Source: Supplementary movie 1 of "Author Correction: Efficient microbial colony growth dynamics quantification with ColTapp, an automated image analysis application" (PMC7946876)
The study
The authors present ColTapp, an application that analyses images of microbial colonies on agar plates. They demonstrate how growth parameters are derived using 22 time-lapse movies of Staphylococcus aureus colonies on blood agar, chosen to include both homogeneous and heterogeneous colony lag times and various colony densities.

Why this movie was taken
It is cited as an illustration of that dataset. One whole plate is seen in greyscale, with part of another plate at the lower left; there is no fluorescent marker. Faint lettering on the plate, pale bands and bright rim reflections are present from the first frame. The strain and this plate's lag-time category are not given in the available text. A clock at top left starts at 00:00 h; the last frame reads 10:20 h, but the clock may restart every 12 h (423 frames at 10 min would be about 70 h), so total duration and interval are unsure. No scale bar.

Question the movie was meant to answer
When does each colony become detectable, how does its size change with time, and how do colonies on the same plate compare?

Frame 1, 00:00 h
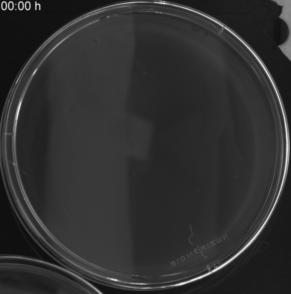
Staphylococcus aureus cells have been plated on blood agar, where each viable cell or small clump can found a colony. S. aureus lacks flagella, so daughters pile up where they are born and each future colony should mark its founder's position. A founder first passes through lag, rebuilding ribosomes and metabolism and repairing any damage, and then divides, roughly every half hour in rich warm medium. Known colony behaviour is that early growth is near exponential. Later, nutrients and oxygen run short inside the mound, expansion comes mainly from the rim, and neighbours drain the same agar.

The experiment reads this history from colony size. A colony's appearance time reports lag plus the divisions needed to reach visibility, so late appearance can reflect long lag or slow early growth. Later size also depends on crowding.

At 00:00 h the plate is still in this hidden phase: the dark agar carries no discernible colonies, and the close-up shows only the plate's lettering and faint marks already present at the start. Contrast will come from dense cell mounds scattering light against the agar, which typically takes on the order of a hundred thousand cells or more. The bare surface therefore cannot tell us whether founders are dormant, in lag or already dividing.

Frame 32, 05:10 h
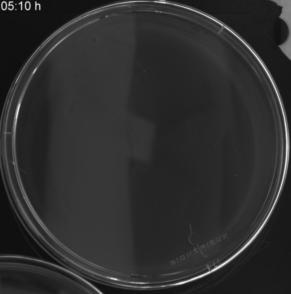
The founders have not yet built a detectable colony: at 05:10 h the agar is as bare as at the start, and the only faint specks were already there and have not grown. This silence is expected and does not show that the cells are dormant. Even a founder that skipped lag and doubled every half hour would have completed only about ten divisions, leaving roughly a thousand cells, probably a patch a few tens of micrometres across and far too small to scatter visible light at this scale. Reaching a hundred thousand cells takes about seventeen doublings, or eight to nine hours plus any lag.

The interval therefore argues against very early visible growth, such as from large deposited clumps, but cannot separate lagging founders from dividing microcolonies. Any differences in lag among founders remain hidden until colonies start to cross the detection threshold.

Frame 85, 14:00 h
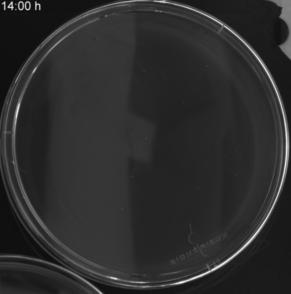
The first founders have probably now built mounds dense enough to scatter light. By 14:00 h a handful of pinpoints dot previously bare agar, including near the plate centre, below it and toward the upper right, and they are clearest only at the end of the interval. At the detection limit, they become convincing as colonies only if they stay put and enlarge.

If half-hourly doubling and a threshold near a hundred thousand cells are right, growth accounts for roughly nine hours, leaving up to about five for lag. Doubling every 45 to 50 minutes with little lag, or a higher threshold, would fit equally well. The pinpoints are few and far apart, so neighbours are unlikely to be limiting each other yet. Whether the remaining agar holds late founders or none is still unknown.

The clock passes 12 h without resetting, so the suggested 12 h restart is wrong.

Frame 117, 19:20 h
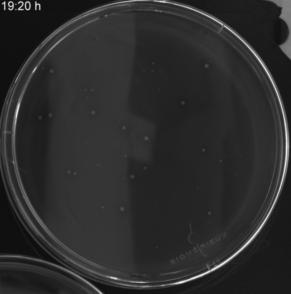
The founders are becoming visible one after another, so this population is not synchronous. The pinpoints near the plate centre, below it and toward the upper right have stayed put and enlarged, confirming them as colonies. Others join steadily: the pair near the left rim is discernible by about 16 h, the first colony near the lower-right rim at about the same time, and a lone colony at the bottom only around 18:30 to 19:20 h. By 19:20 h about 25 colonies are visible, and early arrivals are generally the largest, as expected if size mainly records a head start.

A five-hour delay would equal about ten half-hourly doublings. Matching that through starting number alone would need an early founder clump of around a thousand cells, so unequal lag is probably involved, though slower growth could contribute. Crowding is an unlikely cause, because the late bottom colony sits far from any visible neighbour. Parallel size curves from here would favour lag; diverging ones would point to growth rate.

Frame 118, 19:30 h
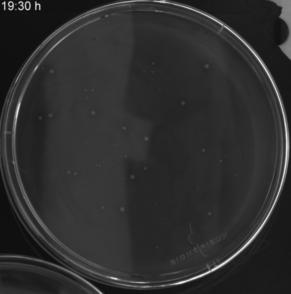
The colonies do not visibly change over these ten minutes, which is what their biology predicts. Even a cell doubling every half hour completes only a third of a division. In other work *S. aureus* colonies widen at the rim by about 55 µm per hour (PMC6172231), so each rim probably advances less than 10 µm. If this is a standard 9 cm dish, the image resolves only about 0.3 mm, so that advance is invisible.

The established colonies toward the upper right and near the centre keep their positions and size ranking, consistent with non-motile cells piling up in place. The faintest specks brighten or fade slightly, but the pale reflection across the plate jumps at the same moment, so this cannot be read as new founders emerging or colonies stalling. The thin dark surrounds of some colonies are still too narrow to tell an image-processing edge from the first haemolysis of the blood agar. Separating delayed starts from slower growth still needs hours of size data.

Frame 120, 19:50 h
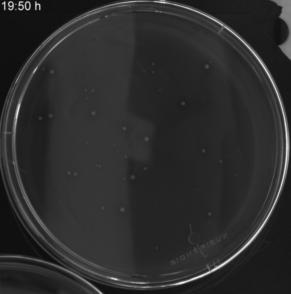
The established colonies show no measurable growth over these 20 minutes, as expected when each cell completes less than one division and a rim advances by only a fraction of a pixel. The colonies near the centre and toward the upper right keep their relative positions and size ranking, so this pause in visible change says nothing about nutrient limitation.

A few more founders may be nearing the detection limit. A faint speck just left of the established colony below the centre, and another in the open agar left of centre, are discernible at both 19:40 and 19:50 h. They remain candidates, because the shifting reflection and compression alter faint contrast by a similar amount.

If the speck below the centre enlarges, it would be a late colony beside an early one. Its founder could have had a longer lag or grown more slowly, perhaps because the larger neighbour drew down shared nutrients. A late colony in open agar would be harder to attribute to competition.

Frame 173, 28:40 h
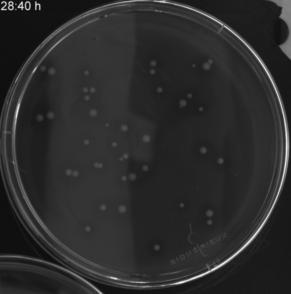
Founders continue to break through hours after the first colonies, so this population has a long tail of late growers. About 42 colonies now stand where some 25 were visible at 19:20 h, and both candidate specks, below and left of the centre, have become real colonies. Three small ones, two in the central cluster and one toward the upper right, appeared only around 23 to 25 h, about ten hours after the first. At half-hourly doubling that equals 20 divisions, a millionfold, so initial clump size cannot explain it. In other work, late *S. aureus* colonies from stressed cells start late but then grow at the normal rate (PMC6172231). The lone lower-right colony fits: visible from about 22 h, after some seven hours it is nearly as wide, about 1.3 mm if the dish is 9 cm, as its earlier neighbour was at that age.

The colonies are also changing the agar. A dark halo now surrounds the established ones, fading out roughly 2 to 5 mm from their centres and widest around the early upper-right colony. This is probably haemolysis: *S. aureus* alpha-toxin makes such zones on blood agar (PMC10467129), and lysed red cells scatter less light. Greyscale cannot exclude another chemical change. The closest pairs now nearly touch.

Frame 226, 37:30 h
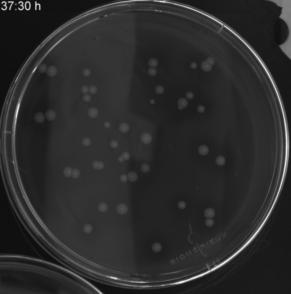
Recruitment of new founders has nearly stopped, and the plate is now mainly widening colonies that already exist. About 16 colonies joined during the preceding interval, but only one clear newcomer appears here, between the upper-centre colonies and the lobed group to their right. It is discernible by about 30 h, some 16 to 17 hours after the first, and slowly enlarges. Most founders able to grow have probably already broken through, although nutrient depletion or agar drying could also hold back stragglers.

The late, lone lower-right colony advances its rim at about 55 µm per hour if the dish is 9 cm, as fast as isolated early ones (about 45 to 60). Equal rates favour delayed starts, although rim expansion can hide differences in doubling time. In the central cluster the rims move more slowly, mostly about 30 to 45 µm per hour whether a colony is early or late, which fits neighbours drawing down the same agar. Close pairs now touch or fuse into lobed outlines, as expected of non-motile cells pushed outward by growth.

The dark halos spread at roughly 0.2 to 0.3 mm per hour, about five times faster than the rims, and now cover over two-fifths of the agar. That outrunning is what a secreted, diffusing haemolysin would do; cells themselves do not travel that fast.

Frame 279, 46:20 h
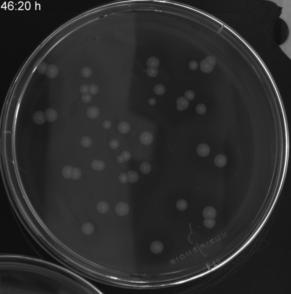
The plate has moved into pure expansion: no convincing founder joins over these nearly nine hours, so the stragglers have either emerged or are being held back. The last arrival, between the upper-centre colonies and the lobed group, advances its rim at about 35 to 40 µm per hour if the dish is 9 cm, against roughly 50 for much larger isolated colonies. It lies only about 3 mm from a neighbour, so its moderate shortfall looks more like crowding than an intrinsically slow cell.

Crowding now shows clearly. The isolated colonies gain 0.8 to 1 mm in diameter, whether they appeared at 16 h or at 22 h, whereas several in the central cluster gain only about half to two-thirds as much. Across the plate, widening falls with the number of near neighbours and is unrelated to appearance time. Shared depletion of nutrients in the agar is the likely cause, with accumulated acid possibly contributing. Touching pairs, such as those left of centre, merge further yet keep lobed outlines, and growth probably continues mainly on their outer flanks.

The dark zones, probably lysed blood, reach some 6 to 7 mm from isolated colonies and begin to join. About two-thirds of the agar is now affected, so each colony's secretions reach well into its neighbours' territory.

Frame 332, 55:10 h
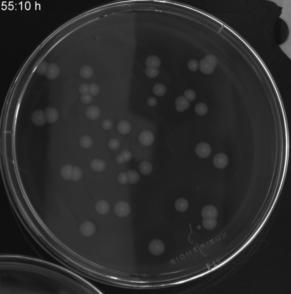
A very late founder has joined, so recruitment had not ended. In agar essentially bare at 46:20 h, just left of the touching lower-right pair, a speck appears by about 47 to 48 h, stays put and enlarges. This is some 34 hours after the first colonies. It emerges in agar its neighbours had already darkened, so red-cell lysis does not stop a new colony. After eight hours it is about as wide as some earlier newcomers were at that age but clearly fainter, so a very long lag probably dominates, with somewhat slow growth possible too. A later-arriving founder is another explanation: cells shed or carried by moisture from a neighbour, or an airborne contaminant. Greyscale images cannot settle its identity.

Established isolated colonies still widen, by roughly 0.6 to 0.85 mm in diameter if the dish is 9 cm, a rim advance near 40 µm per hour and slightly slower than before. Several central colonies gain about half that, consistent with continued local depletion. Touching pairs fuse further, and the pair left of the central cluster now forms a single oval.

The dark zones have largely run together, with about nine-tenths of the agar now darkened; they no longer mark single colonies.

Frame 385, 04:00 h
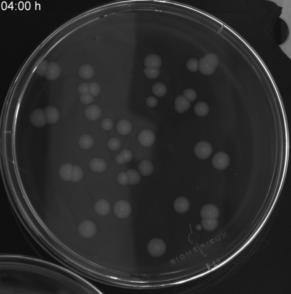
The colonies are still expanding, but more slowly: isolated ones at the lower right and bottom gain roughly 0.5 to 0.7 mm in diameter over nearly nine hours if the dish is 9 cm, a rim advance near 35 µm per hour against about 50 at 37 to 46 h. The clock has reset after 60 h, so 04:00 means about 64 h elapsed. Crowded central colonies advance at roughly 20 to 30 µm per hour. Because isolated colonies have slowed too, plate-wide nutrient decline, drying agar or waste probably now adds to local competition, though size alone cannot separate these.

The last founder stays put beside the lower-right pair and clearly enlarges, narrowing the gap. About 17 hours after appearing, it is about a fifth narrower than the upper-centre newcomer was at that age, and its rim moves more slowly. A very long lag or late arrival still explains its lateness, but its growth is now weaker too. Inhibition by two large neighbours and an ageing plate are the simplest causes; an inherently slow grower cannot be excluded.

The agar darkening is now almost continuous across the plate, so the blood in it has probably been lysed nearly everywhere. No further founder appears, but the last surprise makes me reluctant to call recruitment finished.

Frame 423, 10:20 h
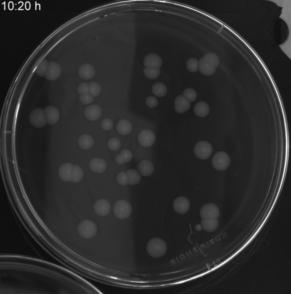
The colonies are still expanding at about 70 h, so this plate has not reached a final size. The isolated bottom colony gains about 0.5 mm in diameter over six hours if the dish is 9 cm, a rim advance near 40 µm per hour with little further slowing. Other isolated colonies, including the lone lower-right one, have dropped to about 20 to 35 µm per hour, and crowded central ones to roughly 15. That fits nutrients running down across the whole plate and fastest where colonies are dense, perhaps with accumulated waste.

The last founder enlarges slightly and now almost meets the lower-right pair, so it will probably be squeezed on that side. No new founder appears. Fused pairs keep their lobed outlines, as expected of non-motile cells that displace rather than intermix.

Colony size now carries two histories. Appearance, spread over some 34 hours, sets the head start, and crowding then modifies it: the lone lower-right colony, visible only from about 22 h, nearly matches the early colony near the centre. End-point size alone would therefore misreport lag. The agar carries a third record: its darkening, first seen as halos, now covers nearly the whole plate and no longer shows which colony caused it.

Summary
Each founder on this plate passes through a hidden lag, divides into an invisible microcolony, and then builds a mound dense enough to scatter light. Because *S. aureus* does not swim, each colony stays where it was founded. The first pinpoints appear at about 13 to 14 h. By 19:20 h about 25 colonies are visible, and by 28:40 h about 42. One more emerges by 30 h and a last one at about 47 to 48 h, so visible emergence spans some 34 hours. Unequal lag probably dominates, since late colonies widen as fast as early ones with similar space around them.

From about 30 h the plate mainly expands existing colonies. Isolated rims advance roughly 50 µm per hour if the dish is 9 cm, slowing to about 35 by 64 h. Crowded colonies gain less, probably through shared nutrient depletion, and touching pairs fuse. Expansion continues at 70:20 h, which the clock, reset after 60 h, shows as 10:20 h.

The colonies also alter the agar. Dark halos, probably haemolysis, surround them from about 22 to 24 h, outrun the rims and merge over nearly the whole plate by about 60 h.

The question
The movie answers well for relative size and order. The bare plate at 00:00 h, the early colonies at 19:20 h and the newcomers at 28:40 h establish strongly heterogeneous appearance; the last founder is barely a trace at 46:20 h and present at the end. Size first follows appearance time closely, then location as well: diameter gain after 37 h falls with crowding and is unrelated to appearance time.

Detection times are uncertain by about an hour because faint specks compete with compression and reflections. Absolute size lacks a scale, and fused pairs blur individual edges. Appearance combines lag with early growth, so lag itself is inferred.

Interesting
Later colonies overtake earlier ones. The bottom-left colony, not yet visible at 19:20 h, ends wider than a crowded colony up and left of the centre that appeared by about 14:30 h. Local nutrient supply may outweigh a six-hour head start. I am fairly confident of the reversal, less of its cause; replating at set spacings would test it.

The halo front moves at roughly 0.2 to 0.3 mm per hour, several times faster than the rim, as a diffusing toxin could. I am confident that darkening starts at colonies and spreads, moderately that it is haemolysis. A toxin-deficient strain on the same agar, or plain agar, would test it. The last founder grew inside a darkened zone, so the change is not prohibitive.

The wide spread hints at stressed founders. The paper's companion plot, supplementary movie 2, separates control colonies, which on plates of this density appear in a narrow band near 8 to 11 h, from rifampicin-labelled ones spread from about 12 h to beyond 40 h. This plate resembles the second group, although its label is not given. Related work found that late *S. aureus* colonies come from long single-cell lag and revert on replating (PMC6172231). The last founder could be such a cell, a shed or carried cell, or a contaminant; sequencing and replating would tell.

Colonies often look paired, but within the area they occupy their spacing matches random scatter, and late colonies are not significantly closer to early ones, so the pairing needs no biological cause.

